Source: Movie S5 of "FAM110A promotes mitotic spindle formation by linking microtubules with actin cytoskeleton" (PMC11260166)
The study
The authors film human RPE1 cells (hTERT-immortalized) entering mitosis and test what FAM110A, a protein they had earlier found at spindle poles, does to actin and microtubules. They deplete it with siRNA and add back normal or altered versions.

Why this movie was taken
It is one of the add-back tests. The cell is treated with FAM110A siRNA and carries a doxycycline-inducible mCherry-FAM110A lacking residues 40-61, a region tested for its role in actin binding. Four panels, left to right: SiR-Tubulin (microtubules), sAC-GFP (shuttling actin chromobody, a probe for filamentous actin), mCherry (the FAM110A mutant), and merge (microtubules magenta, actin green). Live confocal Airyscan imaging of a single plane, chosen where the nucleus is largest; one frame every 25 s, printed clock 00:00 to 08:45 (min:s). By the methods, filming starts about 1 min before nuclear envelope breakdown. Scale bar 10 µm.

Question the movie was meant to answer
With this mutant in place of the endogenous protein, do actin structures form during early mitosis, and how do they relate to the microtubules in place and time?

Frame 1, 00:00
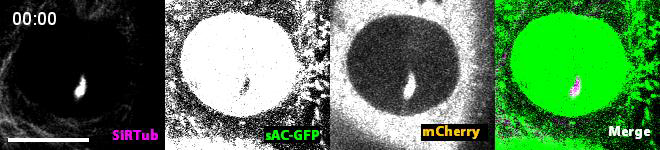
This RPE1 cell is in late prophase, with its nuclear envelope still acting as a barrier. Normally the duplicated centrosomes nucleate growing microtubule asters, and once the envelope breaks down these microtubules capture chromosomes and build the spindle, while actin filaments can assemble nearby. The experiment asks whether that actin still forms around the microtubules when endogenous FAM110A is depleted and replaced by a version lacking residues 40-61, a candidate actin-binding region.

The intact envelope shows in how the two proteins are partitioned: the sAC-GFP probe fills the nucleus to display saturation, while the mCherry mutant stays mostly in the cytoplasm. The nuclear sAC-GFP is probably a free, imported pool rather than filaments, because the shuttling probe accumulates there.

Within the nuclear outline, one compact tubulin focus coincides with concentrated mutant and a dip in sAC-GFP. This is most likely a centrosome and its aster pressed into a cytoplasm-filled fold of the envelope, as dynein pulling is known to produce in prophase. The mutant therefore still reaches the centrosomal region without residues 40-61. The second centrosome is not evident and may lie outside this plane. No distinct actin structure is visible at the focus, though nuclear saturation could hide a faint one.

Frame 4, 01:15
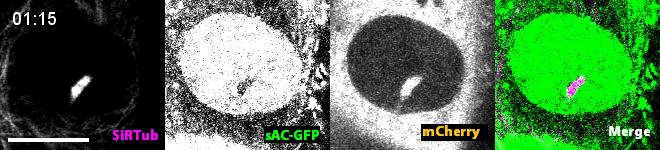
The nuclear envelope still holds back the FAM110A mutant, but the nucleus has probably begun to lose its free sAC-GFP. The mutant keeps a sharp cytoplasmic boundary, while sAC-GFP falls out of saturation progressively across the nucleus. One explanation is that nuclear pores are starting to come apart or import is slowing, so the probe seeps out before the envelope opens to the mutant. Photobleaching could contribute, since no matching cytoplasmic rise is evident.

A thin strand of mutant now joins the tubulin focus to the nuclear rim, strengthening the earlier reading of an aster in a cytoplasm-filled fold. The aster tilts and lengthens as the nucleus changes shape, consistent with microtubule motors pulling on the envelope, though movement through the single plane could look similar. The mutant stays concentrated with these microtubules, and sAC-GFP remains reduced there, so no actin structure has become detectable around the aster before breakdown.

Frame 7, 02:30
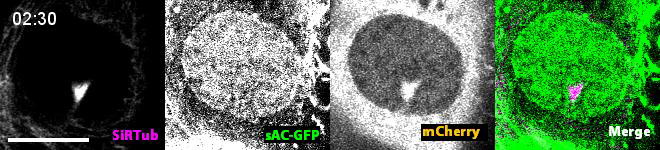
The nuclear envelope is now becoming leaky in both directions, most likely because its pore complexes are coming apart. Nuclear sAC-GFP keeps falling at each time point, while the mutant's level inside the nucleus creeps up. Photobleaching cannot explain that rise, so it strengthens the leakage reading. The mutant still drops steeply at the nuclear rim, so the membrane has probably not torn widely. Faint patchiness in the nuclear signals may come from condensing chromosomes excluding both proteins.

The aster shortens from a rod into a wedge with its narrow end toward the rim, and tubulin now appears in the strand reaching that rim. This suggests microtubules run through the fold, and the mutant stays concentrated on the aster throughout.

With nuclear saturation gone, the absence of actin is more informative: sAC-GFP marks bright, probably filamentous structures near the cell edge but shows no enrichment around the aster. Full breakdown has yet to test this.

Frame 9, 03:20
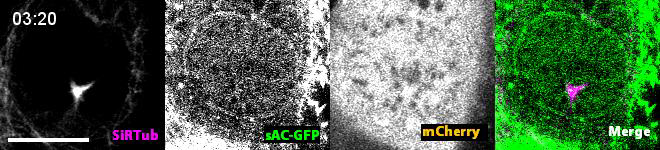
The nuclear envelope has now lost its barrier function, so nucleoplasm and cytoplasm mix. The FAM110A mutant rises partway inside the nucleus, then reaches the cytoplasmic level and its steep rim disappears within one 25 s step. That acceleration suggests membrane rupture following pore disassembly. Dark patches left in the mutant signal are probably condensed chromosomes excluding it.

As the nuclear sAC-GFP pool drains, the probe outlines a thin rim at the former nuclear boundary, first clear at 02:55. This is probably actin on the envelope's cytoplasmic face, since actin is known to accumulate on the nuclear envelope of RPE cells in early mitosis (PMC6634967), though probe held on membrane remnants could look similar.

The aster extends a pointed arm inward and keeps a strand toward the rim. The sAC-GFP dip that marked it has filled in as the surrounding pool drains, leaving no clear enrichment and no filaments there. The mutant, however, remains brightest at the aster even after the nucleoplasm equalizes, brighter than nearly all the surrounding cytoplasm. This suggests modest retention at the centrosome without residues 40-61, although organelle-free space and display saturation make the amount uncertain.

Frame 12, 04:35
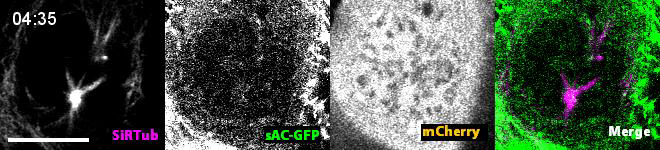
With the envelope barrier gone, microtubules grow into the former nuclear space, where they can reach chromosomes. The aster's single inward arm becomes several within about 50 s, and these lengthen steadily, most likely as microtubule bundles following gaps between chromosomes. A second set of microtubules advances from the opposite side, and a compact tubulin focus appears at its tip by 04:35. This may be the missing second centrosome entering the plane, although a bundle seen end-on could look similar.

The FAM110A mutant now outlines the condensed chromosomes as sharper dark profiles. It stays brightest at the first aster, consistent with some retention there, but is not enriched at the second focus.

The sAC-GFP rim persists faintly at 03:45 and fades by 04:10, as expected if envelope remnants or their actin disperse. From 03:45 to 04:35 a faint, diffuse sAC-GFP haze covers the first aster, roughly 1.5 to 2 times the level just around it but no brighter than the perinuclear cytoplasm. A similar faint signal accompanies the incoming microtubules. This could be a little actin, or merely cytoplasm carrying free probe between the chromosomes. No cables radiate from either site, whereas one cell given wild-type FAM110A in the same study forms a bright, branched actin star around its aster at this stage. The mutant therefore seems to support little actin assembly here, rather than demonstrably none.

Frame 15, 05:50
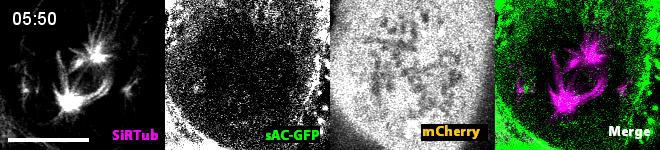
The cell now has two poles organizing a bipolar spindle. The second tubulin focus turns from a compact dot into a radiating aster, supporting its identity as the missing centrosome. Much of that change comes in the last 25 s, so movement into the plane probably adds to real microtubule growth. The poles barely separate (roughly 6 to 6.5 µm), while the first aster's arms lengthen and curve toward the second, whose own fibres extend back. These arms are probably bundles, some perhaps attached to chromosomes or overlapping with opposing microtubules. Peripheral microtubules thin meanwhile, consistent with the interphase array disassembling.

Chromosomes, seen as gaps in the mutant signal, change from scattered dots to elongated, partly clustered profiles around the spindle, suggesting microtubules are gathering them. The mutant is now bright at both poles, above most of the surrounding cytoplasm, so it probably concentrates there modestly, although space free of chromosomes and organelles contributes.

The faint sAC-GFP haze on the asters dims even as tubulin brightens, so it is not tubulin signal leaking into the probe channel. No cables appear at either pole or along the bundles, although the probe remains strong at the cell edge. Bipolar assembly thus proceeds without detectable actin cables in this plane. By now, about 2.5 min after breakdown, this absence says less, because the actin in the study's wild-type add-back cell is also largely gone by that delay.

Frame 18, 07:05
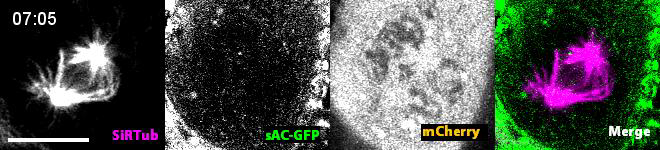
The spindle is now consolidating as microtubules accumulate around the poles and in the bundles between them. Pole separation stays near 6.5 µm, so the change is mainly denser microtubules rather than elongation. Side bundles from the two poles now nearly meet, probably as a mix of overlapping and chromosome-attached fibres, while the second pole's long outward microtubules shorten.

A separate tubulin cluster moves steadily toward the first pole, from about 5.5 µm away to about 3 µm, and touches the aster's edge by 07:05. Its speed is roughly 2 µm/min. In other mammalian cells dynein gathers peripheral microtubules this way, so some of the thinning at the periphery is probably inward transport as well as disassembly. A smaller cluster on the opposite flank edges toward the spindle and is lost from view by 06:40, perhaps joining it too.

Chromosomes gather into larger groups flanking the spindle, some near the tips of straight bundles that may be kinetochore fibres.

sAC-GFP remains at the cell edge, and the faint haze on the asters is no longer distinguishable from its surroundings. No cables appear at either pole or along the incoming cluster. Growing microtubule density therefore does not bring out detectable spindle actin.

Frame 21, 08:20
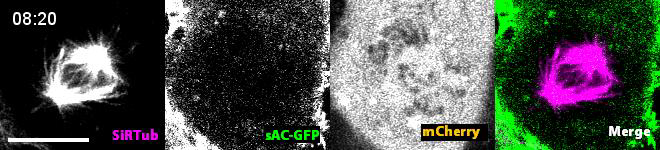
The spindle is still in prometaphase, gaining microtubules without lengthening. The poles stay about as far apart (roughly 6.2 µm), while tubulin fills in around the second pole and thickens the bundles between the two. The incoming cluster, only touching the first aster at 07:05, is drawn fully in by about 07:55, so the spindle absorbs these microtubules in under a minute.

Chromosomes now seem to shape the spindle's interior. Two gaps crossed by thin fibres coincide with chromosome profiles in the mutant channel, and other chromosomes lie near bundle tips on the flanks. The curved bundle on one flank opens into splayed ends, perhaps as microtubules detach or turn over. No metaphase plate has formed.

The mutant still looks slightly bright at the poles, which may combine modest retention with chromosome-free space. sAC-GFP stays at the cell edge. Within the spindle it marks only one compact spot, seen from 07:05 to 07:55 and gone at 08:20, which could be a tiny actin patch or an actin-coated vesicle. With no cloud or cables even at this dense spindle, the negative result persists into prometaphase in this plane.

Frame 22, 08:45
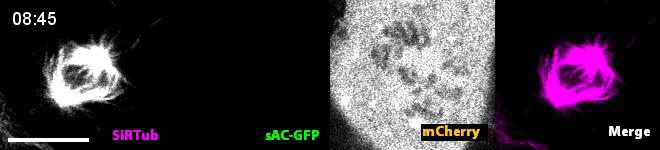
The spindle remains in prometaphase and becomes slightly more compact over these 25 s. Tubulin thickens along the flank where bundles had splayed, so the two poles now sit in a nearly continuous microtubule shell around the chromosome-filled gaps. New growth, bundling or rotation of fibres into the plane could each contribute. Chromosomes, still excluded by the FAM110A mutant, keep nearly the same clustered positions, with no metaphase plate.

The sAC-GFP signal disappears completely, background noise included, so this is almost certainly a missing channel rather than actin loss; the mutant still shows an intact cell edge. This time point therefore says nothing about actin.

The actin result rests on frames through 08:20, and most of all on the two minutes after envelope breakdown. sAC-GFP persisted at the cell edge but showed only a faint, brief haze on the asters and no cables, while a bipolar spindle assembled. In the same study a wild-type add-back cell forms clear branched actin in that window. The contrast fits residues 40-61 being needed for normal spindle-associated actin, though one cell in one plane cannot establish it.

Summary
Mitotic entry dismantles the nuclear barrier so that centrosomal microtubules can reach chromosomes and build a bipolar spindle. At 00:00 the nucleus held free sAC-GFP and excluded the FAM110A mutant, while an aster sat within its outline, probably in a cytoplasm-filled envelope fold. By 02:30 nuclear sAC-GFP had fallen and some mutant had entered. By about 03:20 the mutant had equalized, marking breakdown of the barrier. The mutant stayed brightest at the aster afterwards, suggesting modest retention at the centrosome without residues 40-61.

Microtubule bundles then grew among the condensed chromosomes, which appear as gaps in the mutant signal. A second tubulin focus appeared by 04:35 and was a clear aster by 05:50, giving two poles about 6 to 6.5 µm apart. Afterwards the spindle became denser without lengthening, helped by a peripheral microtubule cluster that touched the first pole at 07:05 and was absorbed by 07:55. Chromosomes clustered around and within the spindle. At 08:45 the cell was still in prometaphase, with no metaphase plate.

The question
With this mutant, no actin cables formed around either pole or along spindle bundles. A faint, diffuse sAC-GFP haze covered the first aster from 03:45 to 04:35, up to about twice its immediate surroundings but no brighter than perinuclear cytoplasm, then faded while tubulin brightened. It could be sparse actin or free probe between chromosomes. The most informative frames run from 03:20 to about 05:25, because in the study's wild-type add-back cell (Movie S4) a branched actin star is obvious around the aster within about two minutes of breakdown and then fades. In that cell actin radiates along the paths of young microtubules; here microtubules grew and formed two poles without visible actin partners. Earlier work reports centrosomal actin during spindle formation in RPE-1 cells (PMC6520610).

The movie answers partly. Nuclear probe masks early actin, the plane is single, and 08:45 lacks sAC-GFP signal. The contrast with wild type fits a requirement for residues 40-61 in normal spindle actin, but it compares single cells and depletion is not shown. In Movie S1 a cell depleted of FAM110A still shows some short actin segments, so cells vary or depletion is incomplete.

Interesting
First, nuclear sAC-GFP fell before the mutant entered freely. Pore disassembly may release smaller proteins first, or probe import may slow. Staged leakage is moderately likely, but bleaching could explain part of the early loss, although cytoplasmic probe changed little then. Inert fluorescent proteins of different sizes, filmed with a labelled nucleoporin and a bleaching control, would test it.

Second, sAC-GFP outlined the nuclear boundary from 02:55 to 03:45, then faded by 04:10. Similar rims appear in the study's control, depleted and wild-type add-back cells, and RPE cells are known to accumulate actin on the envelope (PMC6634967). It is therefore probably perinuclear actin that survives without residues 40-61, with moderate confidence. Phalloidin staining at this stage, a lamin or membrane marker, and latrunculin would separate it from probe held on membrane remnants.

Third, a peripheral microtubule cluster travelled into the first pole from more than 5 µm away at about 2 µm/min, suggesting that the spindle also gains preformed microtubules. The movement is clear, but dynein as the motor is a guess. Volumetric imaging with EB3 would show polarity and growth, and acute dynein inhibition would test transport.

